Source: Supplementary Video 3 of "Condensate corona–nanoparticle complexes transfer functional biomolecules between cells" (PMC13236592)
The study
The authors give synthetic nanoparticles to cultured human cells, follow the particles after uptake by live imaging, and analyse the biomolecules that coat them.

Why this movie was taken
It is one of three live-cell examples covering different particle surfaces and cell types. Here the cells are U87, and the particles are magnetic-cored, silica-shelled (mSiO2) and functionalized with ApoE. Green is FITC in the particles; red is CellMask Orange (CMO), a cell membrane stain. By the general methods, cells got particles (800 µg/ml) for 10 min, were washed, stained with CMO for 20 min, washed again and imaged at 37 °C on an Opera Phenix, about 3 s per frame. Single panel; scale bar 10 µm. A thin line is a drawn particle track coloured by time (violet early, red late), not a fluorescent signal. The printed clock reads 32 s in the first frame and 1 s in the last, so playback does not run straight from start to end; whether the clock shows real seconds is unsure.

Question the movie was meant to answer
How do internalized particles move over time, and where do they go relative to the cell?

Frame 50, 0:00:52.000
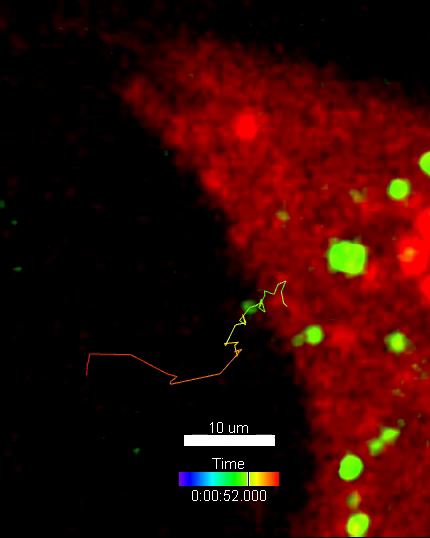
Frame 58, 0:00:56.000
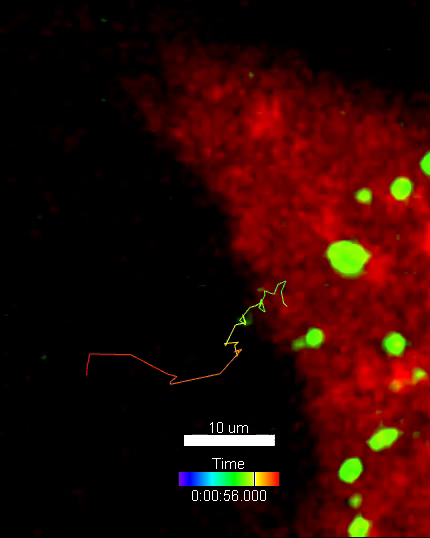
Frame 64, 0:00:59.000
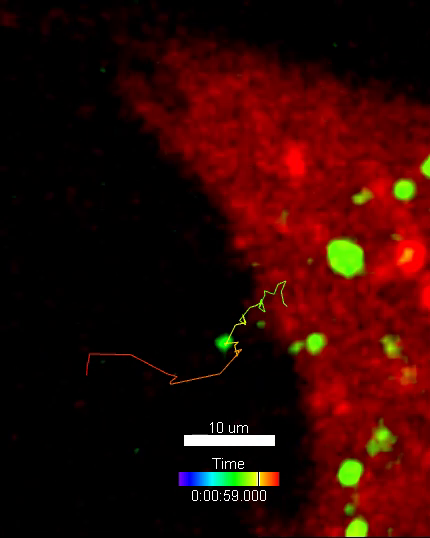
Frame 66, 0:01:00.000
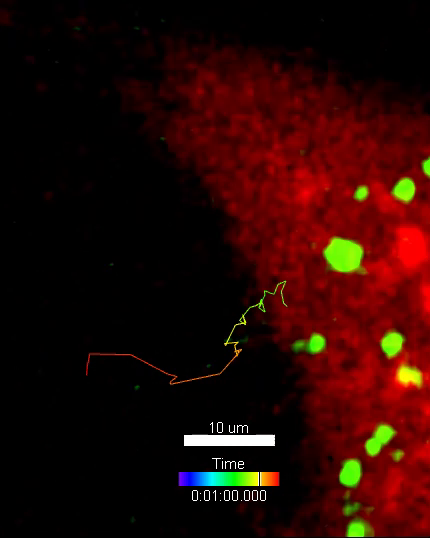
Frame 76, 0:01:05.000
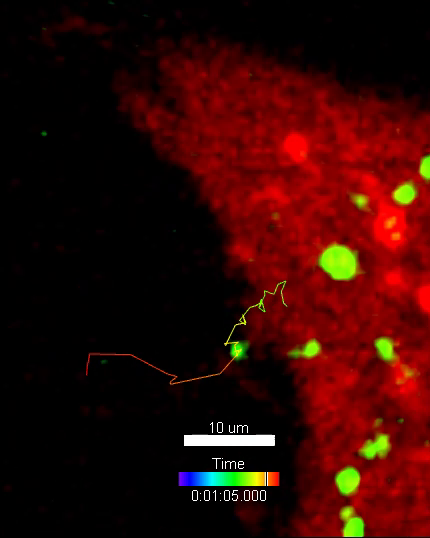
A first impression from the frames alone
One CMO-rich body with FITC spots appears to visit three particle clusters in succession, with different outcomes. Frames: a body several µm wide, with one or two FITC spots inside its outline, passes the largest cluster, reaches a small cluster by 1:07, overlaps a second at 1:08 and lies at a third by 1:09-1:10. The small cluster keeps its CMO overlap to 1:15. The second loses its overlap by the next labelled image. The third is strongly CMO-positive at 1:09-1:10 but looks mainly FITC again at 1:11. Established: endosomes can make brief or lasting contacts and exchange membrane and cargo. Inference: this could be a membrane-rich endosome making serial kiss-and-run contacts, with lasting membrane transfer at one. That would be a route for mixing particle-bearing compartments. Identity across the fast 1:07-1:08 move is uncertain, and one focal plane cannot exclude stacking.

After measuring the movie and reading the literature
Membrane body passes particle clusters; transfer unproven
In one cell, a bright membrane-stained body about 3.5 µm wide overlaps three nanoparticle clusters in turn; two overlaps are plainly reversible, and the third, which seems lasting, coincides with a separate red patch that was already nearby and drifts past, so membrane transfer is not demonstrated.

Whether the body touches or merely overlies the clusters cannot be tested in a single plane, and no compartment marker was imaged. What follows concerns one body and three clusters in one U87 cell.

The cell holds particle clusters that barely move and membrane-dye-rich bodies that do. One such body, about 3.5-4 µm wide with faint FITC spots in some images, passes the largest cluster without overlap, meets a small cluster at clock 1:07, is over a second at 1:08, and lies against a third at the image border at 1:09-1:10. The sequence is visible. The 1:07-1:08 step covers 4.8 µm unsampled, but size and saturation match and the old site is empty, so one body is likelier than two.

Two of three overlaps are reversible. The second cluster gains red for one image, and did so earlier when another CMO body passed. The third is red, not red, red, then not red in successive images up to frame 93, as expected of something moving in and out of plane or view.

Only the small cluster stays redder, its core rising from 14 to 33-110. A faint red patch already lay 16-19 px to its right, and the surrounding red then moves round and past the cluster to its left. In 7 of 8 images after the body has left, a neighbouring spot is brighter than the cluster. That argues for a separate object drifting by. Against this reading, core minus surround rises from 7.5 to 24, profiles often peak at the cluster, core red is still +88 at the end, and the patch brightened after contact. Some membrane left in the cluster, or more plausibly in the patch, is therefore not excluded.

Contacts are easily obtained: a body this size overlaps a cluster at 37% of positions. Yet clusters are red more often than displaced masks, 26 of 180 against 0-7%, so membrane and clusters do associate, though not specifically through this body.

In the other CMO movies, serial visits appear in 0 of 2. Video 2 has one transient crossing of a blurred cluster that is red-poor afterwards; Video 1 has none seen.

The paper does not describe this sequence. Its Figs 1, 4 and 5 show organelle contacts and coat exchange in other experiments. Serial endosome collisions are established with volumes and markers in PMC10397212. The visits are real in projection, transfer is not supported, and interest is low.

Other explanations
1. Serial kiss-and-run with lasting membrane transfer into the small cluster: about 10%. For: core red 14 before, 33-110 after, with some cluster-centred excess. Against: patch present before contact and moving past; a neighbouring disc is brighter in 7 of 8 images; 2 of 3 clusters keep nothing.
2. The body sheds membrane into, or partly merges with, the nearby patch or strand rather than the particle cluster: about 20%. For: a red strand links the area to the body at f70-76, and the patch is brighter afterwards. Against: saturation, fluctuating intensity, unknown focus.
3. Other, including real but non-fusing tethering of the patch to the cluster: about 5%.
Separate question, identity across f81-83: a different body entering from the border, about 20%. For: unsampled 44-px jump. Against: matching size and saturation, vacated site.
FITC bleed-through into red: under 3%; the largest FITC-saturated cluster has no red excess.
Spliced frames: no break within f50-97; duplicates regular, clock jump only at f97>98.

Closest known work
PMC10397212 (opened), nearest: lattice light-sheet volumes show an endosome making multiple collisions and kiss-and-run contacts with different endosomes, EEA1 stepping up after collisions. Same: serial contacts over seconds to minutes with different outcomes. Differs: volumetric, named markers, EEA1 conversion rather than CMO, no particles. Left as new here: only the sight of a large CMO body passing particle clusters, without shown exchange.
PMC9359993 (opened): FERARI-dependent kiss-and-run of Rab5/Rab11 vesicles with sorting endosomes, with cargo flow. Differs: small vesicles, markers, knockouts.
PMC13143211 (opened): macropinosomes dock and fuse with phagosomes in Dictyostelium, PIKfyve-dependent. Differs: documented fusion, other organism.
PMC8186482 and PMC5026700 (search abstracts only): kiss-and-run and full fusion of late endosomes with lysosomes.
PMC13236592 (source, opened): coat exchange between two endosomes, Fig. 4b(iii).

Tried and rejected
Lasting transfer at the small cluster: not established, and not cleanly excluded. Drift of a pre-existing patch explains most of it, but core minus surround rises from 7.5 to 24. FITC spots as identity tag: they vanish between images before the jump. Bleed-through: rejected with the largest cluster. Pure chance overlap of membrane and clusters: 26 of 180 against 0-7% for displaced masks, so not purely random, though measurements are correlated in time and not specific to this body. Automated search of Videos 1-2: a few short excursions, the most prominent viewed. First run on Video 2 failed for memory.

